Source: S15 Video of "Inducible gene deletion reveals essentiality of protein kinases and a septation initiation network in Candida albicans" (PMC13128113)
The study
The authors remove selected proteins from C. albicans, either by inducible gene deletion or by auxin-induced degradation of a degron-tagged (AID*) protein, and film the cells to see how growth, shape and division respond. One of the genes is the previously uncharacterised orf19.193.

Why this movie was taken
It is the control for a companion movie of cells whose only orf19.193 copy carries the degron tag. Here the cells are untagged; for the matching stained samples the paper describes the controls as heterozygous mutants with one untagged orf19.193 allele. They get the same treatment: YPD-grown cells under a YPD agar pad with 1 µM of the auxin analogue 5-Ad-IAA, at 30°C. Single panel, DIC (transmitted light), no fluorescent marker. One image every 5 min; the printed clock (hours:minutes) runs from 00:00 to 10:00. No scale bar is visible in the frames supplied.

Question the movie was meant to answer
How do cells without the degron tag grow, divide and look over time in the presence of the auxin analogue?

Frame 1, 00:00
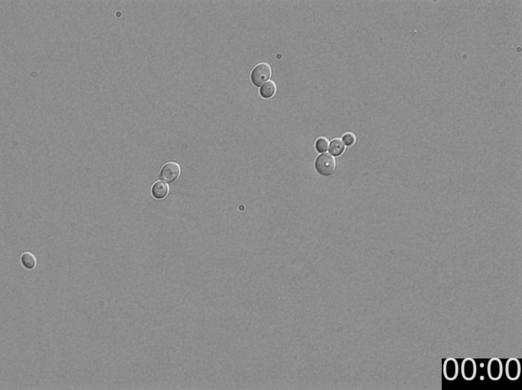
These are Candida albicans cells in the yeast form, which multiply by budding: a mother directs secretion and wall synthesis to one site, inflates a bud there, passes it a nucleus through the neck, then builds a septum that wall-degrading enzymes cut to free the daughter. In degron strains, the auxin analogue bridges an AID* tag to the TIR1 receptor of a ubiquitin ligase, sending the tagged protein to the proteasome. The cells here carry no tag, so their orf19.193 protein should be spared. The movie therefore tests whether 5-Ad-IAA, the agar pad and ten hours of imaging by themselves disturb growth or division.

At the start the cells look healthy and proliferative. The nine visible cell bodies, one alone, two pairs and a cluster of four, are smooth, round to oval, and show no germ tubes or hyphae, as expected in YPD at 30°C. Small bodies attached to larger ones are buds or recently born daughters; DIC cannot tell which, because it does not show whether a septum has closed the neck. Several larger cells hold a single compact granule, probably a polyphosphate-type body inside the vacuole. One still image cannot show growth rate, so this is the baseline.

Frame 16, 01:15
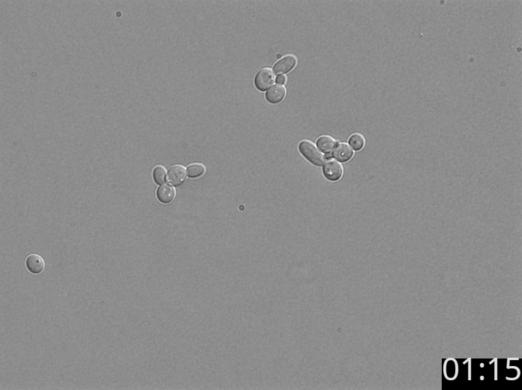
The cells are starting new division cycles in the presence of 5-Ad-IAA, with at least five new buds by 01:15. The cluster's largest cell buds first, at about 00:25. The larger cell of the upper pair follows near 00:40, and two buds show on the other pair by 00:50. Once a site is chosen, growth is quick: the cluster's bud is longer than its mother within 50 minutes. Its ellipse shape suggests that actin-guided secretion stayed focused at the tip before spreading over the surface. It joins its mother at a narrow neck, so this is an elongated yeast bud and not a hypha.

Larger partners budded while still holding smaller ones, so those smaller bodies were probably divided daughters that had not separated. The lone cell and several small cells enlarged without a clear bud, consistent with young cells growing in G1 before Start. The granules shift position within cells, which fits mobile vacuolar bodies.

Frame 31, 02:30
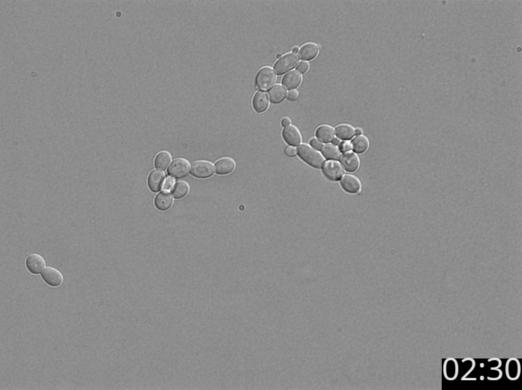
The untagged cells are now cycling fast: visible bodies, buds included, rise from about 15 to about 34 in 75 minutes. In the cluster, the elongated daughter buds from its far tip by 01:30 and its mother buds again by 01:40. Mother and daughter of the upper group do likewise near 01:40. Starting a new bud implies that the previous cycle, including mitosis, was completed. The cluster's newest tip cell carries its own bud by 02:30, about an hour after it emerged, so newborns of this lineage have little G1 delay.

The lone cell buds at about 01:30 and its bud approaches mother size by 02:30, supporting a growth phase before Start rather than arrest. Far-pole budding builds short chains, but constricted necks and oval bodies still mark yeast growth. Cells probably stay together because separation lags and the agar limits movement. The bright bodies among crowded cells are probably buds growing out of the focal plane; DIC cannot rule out a damaged cell. So far, 5-Ad-IAA shows no obvious toxicity.

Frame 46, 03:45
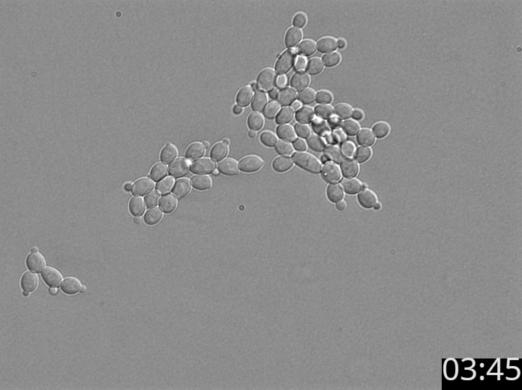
The untagged cells are still multiplying exponentially. Visible bodies, buds included, rise from about 34 to roughly 80 in 75 minutes, a doubling time near one hour. The isolated lineage shows it best: mother and daughter both bud at about 02:40, those buds near full size by 03:30, and all four cells carry small new buds by 03:45. Successive budding rounds are thus about an hour apart, and these newborns bud almost in step with their mothers, probably because large buds already meet the size requirement for Start.

The daughter first buds from its far pole, whereas its mother buds near their shared neck and then from its opposite end, consistent with a bipolar pattern. Branching chains from the upper group and the large cluster meet around 03:00 and merge through growth. Bright spots in the upper group enlarge into cell-sized bodies, and one in the cluster does likewise, which favours out-of-focus buds over damaged cells. Cells remain oval with constricted necks, so 5-Ad-IAA still shows no visible effect on growth or form.

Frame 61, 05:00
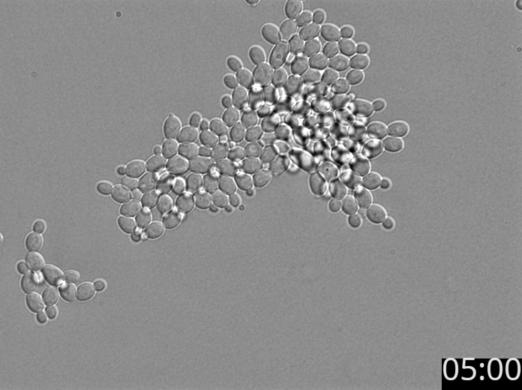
The untagged cells keep cycling at about one budding round per hour, and the main colony is now growing upward as well as outward. In the isolated lineage, the four buds of 03:45 enlarge into near-full-sized cells by about 04:35, leaving eight bodies with few or no obvious new buds. A near-synchronous round follows by 04:50, and by 05:00 the lineage has about sixteen bodies, buds included. Budding therefore stays nearly in step after another round, with no sign of slowing.

The left-hand group touches the main colony at about 04:00, and budding fills the gap by 05:00. Interior cells pack into polygons, while margin cells stay oval and bud into free space. The bright patch spreads from the crowded core, and two bright bodies appear at inner junctions of the small lineage as it rebuds. This supports buds pushed out of focus by lack of lateral room, rather than widespread death. The core can no longer be counted or judged for viability.

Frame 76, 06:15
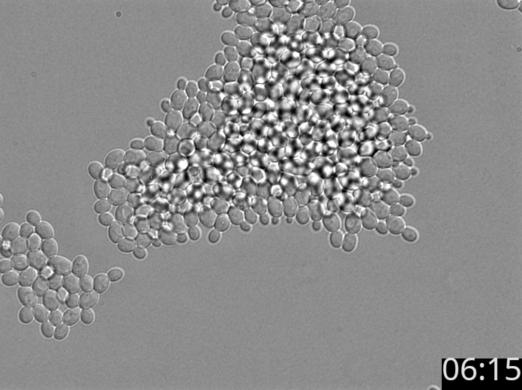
The untagged cells still complete a budding round about every hour, six hours into 5-Ad-IAA exposure. In the small lineage, the buds of 05:00 are near full size by 05:35 to 05:40. The first new buds show at 05:40, an hour after the previous round began, and many cells carry one by 05:50; roughly 35 to 40 bodies are present by 06:15. A neighbour from the edge of the field has joined this group, so that count slightly overstates the lineage's own increase.

The raised bodies in this lineage swell to cell size by about 05:10. Between 05:50 and 06:00 the group spreads, and most of its cells then lie in one focal layer, probably because growth pressure overcame adhesion and let squeezed-up cells slip back. This further supports displaced cells rather than damaged ones.

The main colony lacks that freedom: stacking spreads through its interior, linking with the left-hand group's core and leaving a thin single-layer rim. Rim cells stay oval and bud outward, without hyphae; viability inside remains unreadable.

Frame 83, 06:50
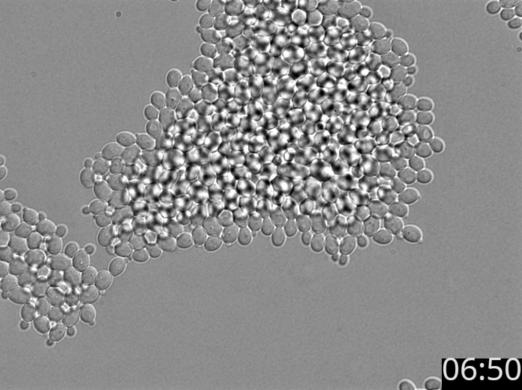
The untagged cells keep to roughly one budding round per hour, and growth has nearly closed the gap between the colonies. In the small lineage, cells mainly enlarge until about 06:30. A new set of small buds starts to appear around its edge at 06:35 to 06:40, 55 to 60 minutes after the previous round began. Compact bright bodies appear at its inner junctions at the same time, so these are probably interior buds pushed out of focus, as in the earlier round.

The main colony's rim is also active: many small buds seen at 06:15 are near full size by 06:50, and two protruding lower cells have rebudded by about 06:40. The margin advances by about one cell length while stacking spreads outward behind it, because interior growth has little lateral room. By 06:50 the small lineage's leading cell meets the main colony.

Visible rim cells remain oval yeast, with no hyphae or obvious lysis, so nearly seven hours in 5-Ad-IAA has not visibly slowed them.

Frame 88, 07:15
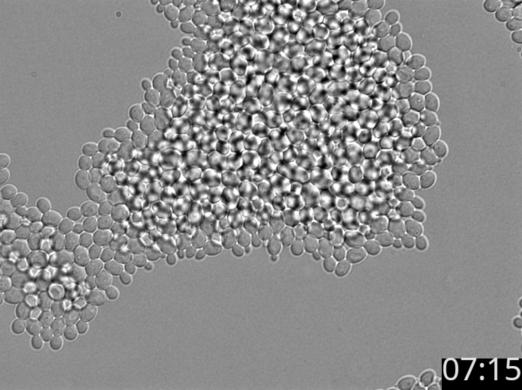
The untagged cells are still in the fast growth phase, and the two colonies now join along a broad front. In the small lineage, the buds that appeared around 06:40 are near full size by 07:10 to 07:15, with few obvious new ones. A bud thus still fills out in about half an hour, as in earlier rounds. The bright bodies at its inner junctions swell over the same period, several into round, cell-sized outlines, so displaced buds remain the best explanation.

The single-cell contact of 06:50 becomes a bridge several cells wide by 07:15, because cells on both sides budded into the gap. On the main colony, the protruding lower buds reach nearly full size, while small new buds dot the lower and left margins from about 07:05. This rim is less in step than the small lineage, probably because it mixes several founders.

Stacked cells shift and change focus between frames, consistent with growth pressure, but interior division cannot be followed. Rim cells remain oval yeast.

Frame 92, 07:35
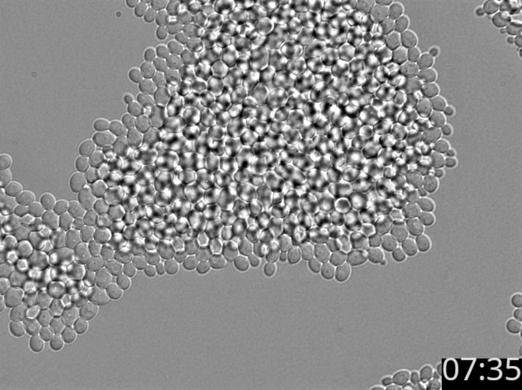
The untagged cells on the main colony's right-hand margin have entered a new budding round, while those along its lower margin are finishing the previous one. On the right, almost no small buds show at 07:15; the first appear at about 07:20 to 07:25, and five or more cells carry one by 07:35. Along the lower edge, small buds seen at 07:15 are approaching full size, so different stretches of rim keep separate phases, as expected if each descends from a different founder.

Stacking spreads into the right-hand rim as its outer cells bud, leaving only one or two flat cells in places. Inner rim cells are probably budding too, with their buds forced out of focus, as in the small lineage. That lineage shows few new buds, about 55 minutes after its last round began, so its next should be near; a longer delay would suggest slowing. Visible rim cells remain oval yeast, without hyphae.

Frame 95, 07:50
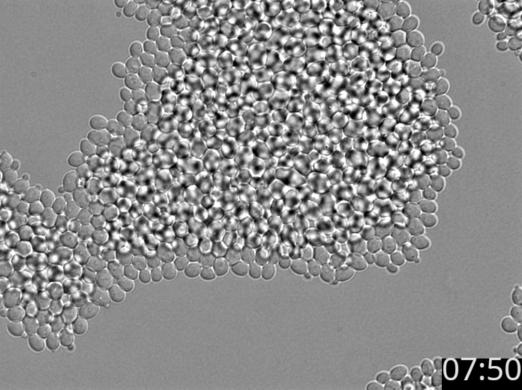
The small lineage starts its next budding round, so these untagged cells are still passing Start nearly eight hours into 5-Ad-IAA. Small buds appear on its upper edge and lowest tip at about 07:45, and a few more dot its margin by 07:50. That is roughly 65 minutes after the previous round began, against 55 to 60 for the rounds before. A difference of one or two 5-minute frames, in a lineage whose synchrony is probably loosening, is not evidence for slowing. Bright bodies multiply across its core at the same time, as expected if confined cells also bud out of focus.

On the main colony's right margin, the small buds of 07:35 swell to roughly half to most of their mothers' size in 15 minutes, so bud expansion remains fast. A few new buds also appear along the lower margin, where the previous set has filled out. Rim cells stay oval, without hyphae; the shifting stacked interior shows neither division nor viability clearly.

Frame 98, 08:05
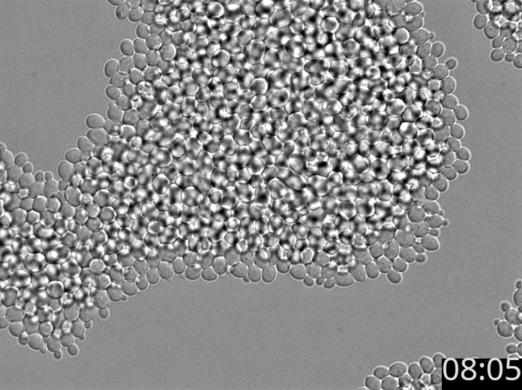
The small lineage's budding round has spread along most of its free edge, so the start seen at 07:45 was a general round and not a few early cells. By 08:05 roughly ten or more small buds line its upper edge, lowest tip and side facing the main colony, and the bud already present at the tip grows to about half its mother's width in 15 minutes. The round is thus close to the hourly schedule, with many cells joining within about 20 minutes and no clear sign of slowing here. The group at the right-hand edge of the field also puts out several new buds.

On the main colony's right margin, the buds of 07:35 are near full size, with a few new small ones lower on that side. Stacking thins the flat left-hand rim and spreads into the bridge to the small lineage, probably because confined cells keep growing. One round interior cell comes into sharp focus and stays, but growth cannot be separated from displacement there. Visible rim cells remain oval yeast.

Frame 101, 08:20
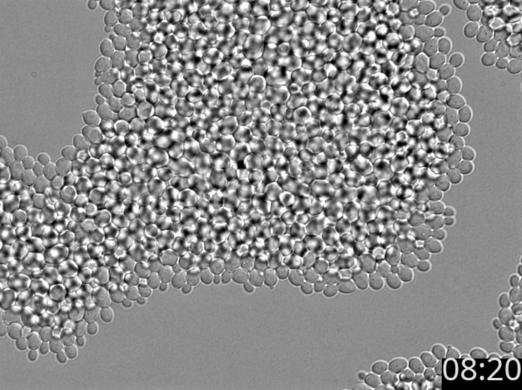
The small lineage's cells are now filling the buds of their latest round. The buds lining its lower tip at 08:05 reach roughly half to most of their mothers' size by 08:20, and those on its upper edge also fill out. Bud expansion thus keeps its earlier pace, which argues further against slowing.

Cells along the main colony's lower margin and bridge are budding again: tiny buds at 08:05 to 08:10 enlarge, and more join by 08:20, about an hour after that margin's previous set. The right margin shows only scattered new buds, nearly all on its lower part. Its middle stretch last began budding at 07:20 to 07:25, so it is now due but not yet clearly late.

The left rim moves outward by nearly a cell width although few new buds are obvious there, which fits growing cells behind it pushing the rim across the agar. The upper-right neighbour comes within about a cell width of the main colony. One small interior outline enlarges from 08:10, possibly a raised bud, although a focus shift could mimic this. Rim cells remain oval yeast.

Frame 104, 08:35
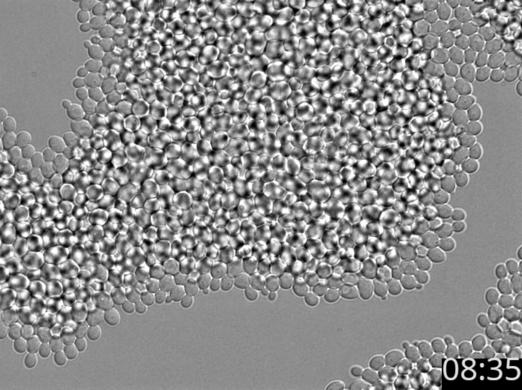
Growth pressure from the stacked colony is now moving the untagged rim cells across the agar faster than their own budding could. The left rim advances by about one and a half cell widths in 15 minutes, whereas a bud needs about half an hour to fill out, so cells behind must be pushing it. Several of its cells also carry small buds, so displacement and new budding coincide there. The upper-right neighbour is still separated by a narrow gap at 08:25 and has joined the main colony by 08:30. The flat sheet between them is mainly the two existing rims pressed together: the gap had been shrinking steadily since before 08:05, and the last strip was no wider than a cell.

The small lineage's tip buds reach near full size, about 50 minutes after the round began, and the lower margin's buds keep filling. The right margin's middle stretch shows few new buds roughly 75 minutes after its last round began, making it the first that looks late. Hidden buds or local crowding could explain this, so it is weak evidence for slowing. Rim cells remain oval yeast.

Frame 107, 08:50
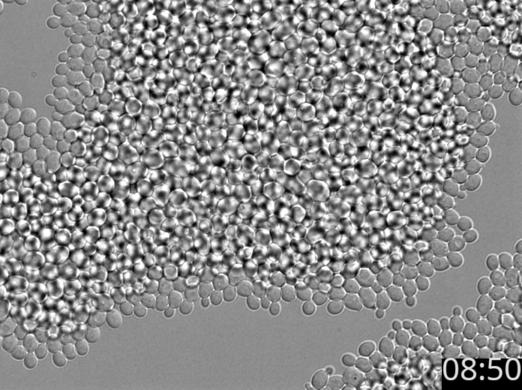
The untagged cells are still budding and pushing one another outward, and the left rim shows the pressure best. Its flat band widens from about two cells to three or four as its edge keeps advancing, by about a cell width in 15 minutes, and the small lineage's upper sheet moves forward alongside it. Filling buds alone are too slow for this. Because the stacked region behind the rim also grows, its expansion probably drives the rim outward, while some squeezed-up cells may slip back into the single layer.

Budding continues at the edges. Small buds along the lower margin and its right-hand corner enlarge, and the group entering from the right edge gains new buds and closes in on the main colony. On the late right margin a first tiny bud appears at 08:40 and a few more by 08:50, some 80 to 90 minutes after its last round began. These cells are therefore delayed rather than arrested, although too few bud to call a general round. The small lineage's tip shows no clear new buds 65 minutes after its last start, so it is due now. Rim cells remain oval yeast.

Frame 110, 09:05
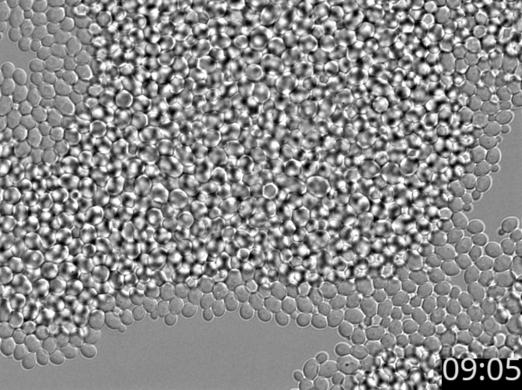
The untagged cells on the late right margin now start a fuller budding round, while sliding sheets of cells close the remaining gaps. The tiny buds of 08:40 to 08:50 enlarge slightly and new ones join, so by 09:05 several neighbouring rim cells carry one. That stretch was delayed, not arrested, with an interval of roughly 80 to 100 minutes. The small lineage's lower tip still shows no clear buds about 80 minutes after its last round began, although a cell nearby has one. Two stretches now look late, so mild slowing is more plausible; crowding or local nutrient depletion could cause it, as could hidden buds.

The lower-right group touches the main colony at about 08:55 and is joined by a broad flat sheet by 09:00. The left rim moves out by two or three cells and nearly fills the notch beside the small lineage. Both changes outpace bud growth, supporting pressure-driven spreading. Lower-margin buds are mostly near full size, and visible rim cells remain oval yeast without hyphae.

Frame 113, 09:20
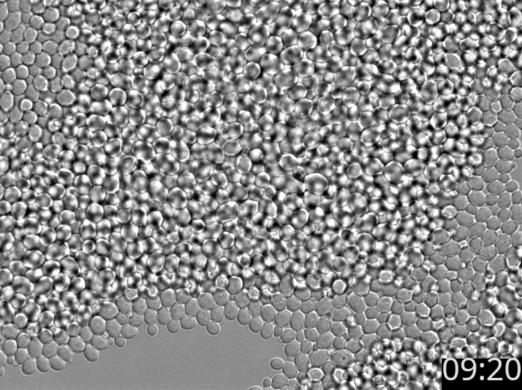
Pressure from the growing colonies closes the remaining free spaces on the left and right. The left notch goes first: it is nearly filled at 09:05 and a continuous sheet by 09:10. The open wedge between the main colony's right margin and the lower-right group is still there at 09:10, nearly filled by 09:15, and only a sliver at the edge of the field by 09:20. It shrinks steadily from frame to frame as its two margins slide together. The lower margin also advances by about one cell width into a shrinking bay. As before, this outpaces budding, so existing cells were probably pushed in together.

Where the fronts meet, oval cells press into polygons, and a few bright-edged bodies appear in the left sheet, probably buds or cells lifted once lateral room ran out.

The right margin's new buds are now enclosed and can no longer be followed. Buds on the lower edge still enlarge, but the small lineage's tip shows few clear buds about 95 minutes after its last round began, which strengthens the case for local slowing. Crowding or nutrient depletion remains as plausible as any drug effect. Free-edge cells remain oval yeast, without hyphae.

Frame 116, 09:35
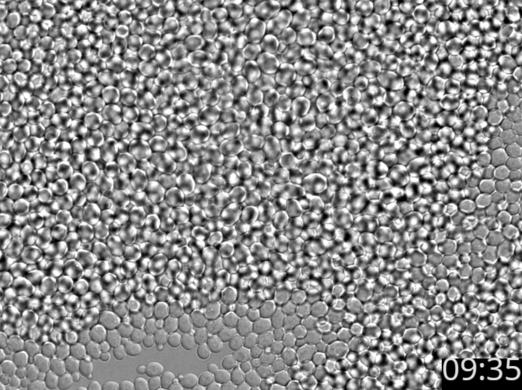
The untagged cells have almost run out of agar surface, so growth now goes mostly upward. The flat sheet at the upper left, formed when the left notch closed, is still largely one layer at 09:25, partly stacked by 09:30 and stacked throughout by 09:35. Budding alone is too slow for this, so compressed cells probably buckled out of the layer or were overridden by neighbours. On the right, stacking from the main colony and lower-right group spreads into the sheet between them and joins in its lower part, leaving narrow flat patches of polygonal cells.

The small lineage's lower tip now buds again: a clear small bud shows at 09:25 and several by 09:35, roughly 95 to 105 minutes after its last round began. Like the right margin, it was delayed rather than arrested. The last bay shrinks to a slit as the margins advance and another group enters from the lower edge of the field by 09:30. Its leading cell carries a small bud at 09:35, and a few small buds remain on the opposite rim, so division continues where edges are free. With so little free edge left, further intervals can no longer be timed. Visible rim cells remain oval yeast, without hyphae; interior viability is unreadable.

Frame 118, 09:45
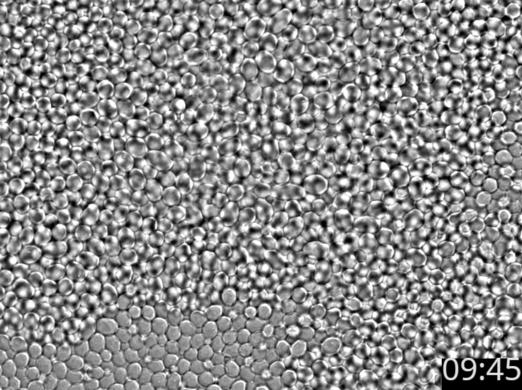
The untagged cells now cover all the agar in view, so further growth here must go upward or push neighbours out of the field. The last bay narrows to a thin slit by 09:40 and is a continuous sheet by 09:45. Ten minutes is too short for budding to fill it, so the opposing margins were probably driven together by pressure from the stacked colony behind them. Cells in the new sheet are oval to polygonal, and small bright bodies appear at several of their junctions. These are probably buds or small cells already being squeezed upward, as in earlier closed gaps.

Stacking also advances into this sheet from the lower-right group and shrinks the flat patches near the right edge. In the older interior, cells mostly jostle and change focus. One very bright round body appears there at 09:45; it could be a raised cell or a damaged one, and a single frame cannot decide. The last free edges for timing budding are gone, but flat-layer cells remain yeast-form, without hyphae.

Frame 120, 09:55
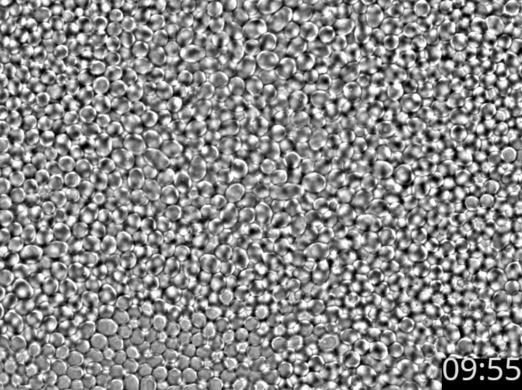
The untagged cells are now compressing and stacking in the last flat areas. At the right edge, the patch of polygonal cells shrinks at 09:50 and is nearly gone by 09:55. In the sheet that closed the last bay, stacking advances from both sides while many remaining cells gain bright edges and smaller outlines. They are probably being squeezed out of the layer or tipped onto their ends, although a focus change could contribute. Ten minutes is too short for a budding round, so this is mainly mechanical rearrangement under accumulated growth pressure.

The very bright body of 09:45 persists at 09:50, then fades to resemble its neighbours by 09:55, which favours a raised cell over a damaged one. Several large interior cells barely move, so the older colony is tightly jammed. Budding can no longer be timed, but readable cells remain yeast-form, without hyphae or obvious lysis, nearly ten hours into 5-Ad-IAA.

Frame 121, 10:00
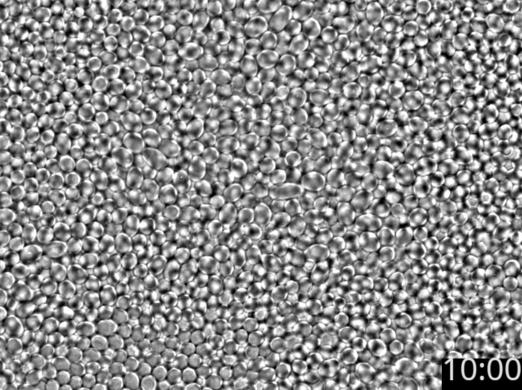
The untagged cells end the movie as a jammed, stacked colony that still rearranges locally. In the right-hand interior, several larger round to oval cells sharpen while a nearby smooth pair becomes smaller and bright-edged. These opposite changes suggest cells shifting between layers, although a focus change could contribute. Five minutes is too short to read them as growth. A large elongated cell near the centre barely moves. The last flat sheet at the lower edge keeps breaking up: stacking closes in from its sides, more of its cells gain bright edges, and only a small patch of smooth outlines is left.

Over ten hours in 5-Ad-IAA, nine visible bodies and incoming neighbours filled the field by budding, with rounds about an hour apart until late local slowing accompanied crowding. Readable cells stayed yeast-form, without hyphae or obvious lysis. The treatment alone therefore does not block growth or division, so a strong early defect in the degron-tagged cells would be hard to blame on it. Subtle drug effects and interior viability remain untested.

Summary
*Candida albicans* yeast multiply by budding: a cell commits at Start, directs secretion to one site, inflates a bud and eventually separates from it. These untagged cells lack the AID* degron, so 5-Ad-IAA should leave their orf19.193 protein intact.

Nine visible bodies at 00:00 gave at least five new buds by 01:15 and roughly 80 bodies by 03:45, doubling about hourly at that stage. In the small lineage, founded by one cell, mothers and daughters budded nearly in step from 02:40, with rounds starting every 55 to 65 minutes until 07:45. Colonies merged and began stacking, probably because interior cells lacked lateral room; by 06:15 stacking filled most of the main colony. After about 08:00 rims slid outward faster than their own budding could explain, while some margins took 80 to 105 minutes to bud again, then did. Cells covered the field by 09:45 and were mostly stacked and jammed by 10:00. Readable cells stayed yeast-form throughout.

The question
Cells without the degron tag grew and divided rapidly in 5-Ad-IAA, with smooth oval bodies, constricted necks and no hyphae or obvious lysis. The movie answers this clearly for about the first eight hours: compare 00:00, 03:45, 06:15 and 08:05, where free edges still carry buds. It answers only partly afterwards, because crowding coincides with slower budding (09:05) and stacking hides division and viability (10:00). In the study's movie of wild-type SC5314 (S1), one pair followed from 03:35 to about 05:40 also buds about hourly, and that field also becomes packed and stacked. Elsewhere 5-Ad-IAA had no effect on SC5314 growth in liquid culture (PMC13621846). In the companion movie (S14), degron-tagged cells are long filaments by 05:00, a form never seen here, so that change is hard to blame on the treatment. Mild drug effects remain possible because strain and starting density differ between movies, and DIC cannot confirm protein levels, nuclear division or septation.

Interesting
1. Newborn cells budded almost in step with their mothers (02:40 to 05:00). Large buds may already meet the size requirement for Start, leaving little daughter G1 delay. Confidence in the timing is fairly high for the small lineage, low for the cause. Track lineages with size measurements and a G1 marker, in rich and poor medium.

2. The left rim moved outward by about three cell widths between 08:05 and 08:45, though a budding round took about an hour, and a flat sheet later stacked within ten minutes (09:25 to 09:35). The expanding stacked interior may push the rim until no free surface is left, after which confined layers buckle. I am confident of the displacement, moderately of the mechanism. Test with z-stacks, cell tracking, and altered agar stiffness or adhesin mutants.

3. Some margins budded late after about 08:35 but resumed (right margin from 08:40, small lineage's tip by 09:25 to 09:35). Nutrient depletion or crowding could lengthen G1; in other work, growth-induced pressure in confined cells inhibits growth and division (PMC11809470). Confidence is moderate for the delay, low for its cause, since few edges could be followed. Compare seeding densities, perfused medium and no-drug controls.

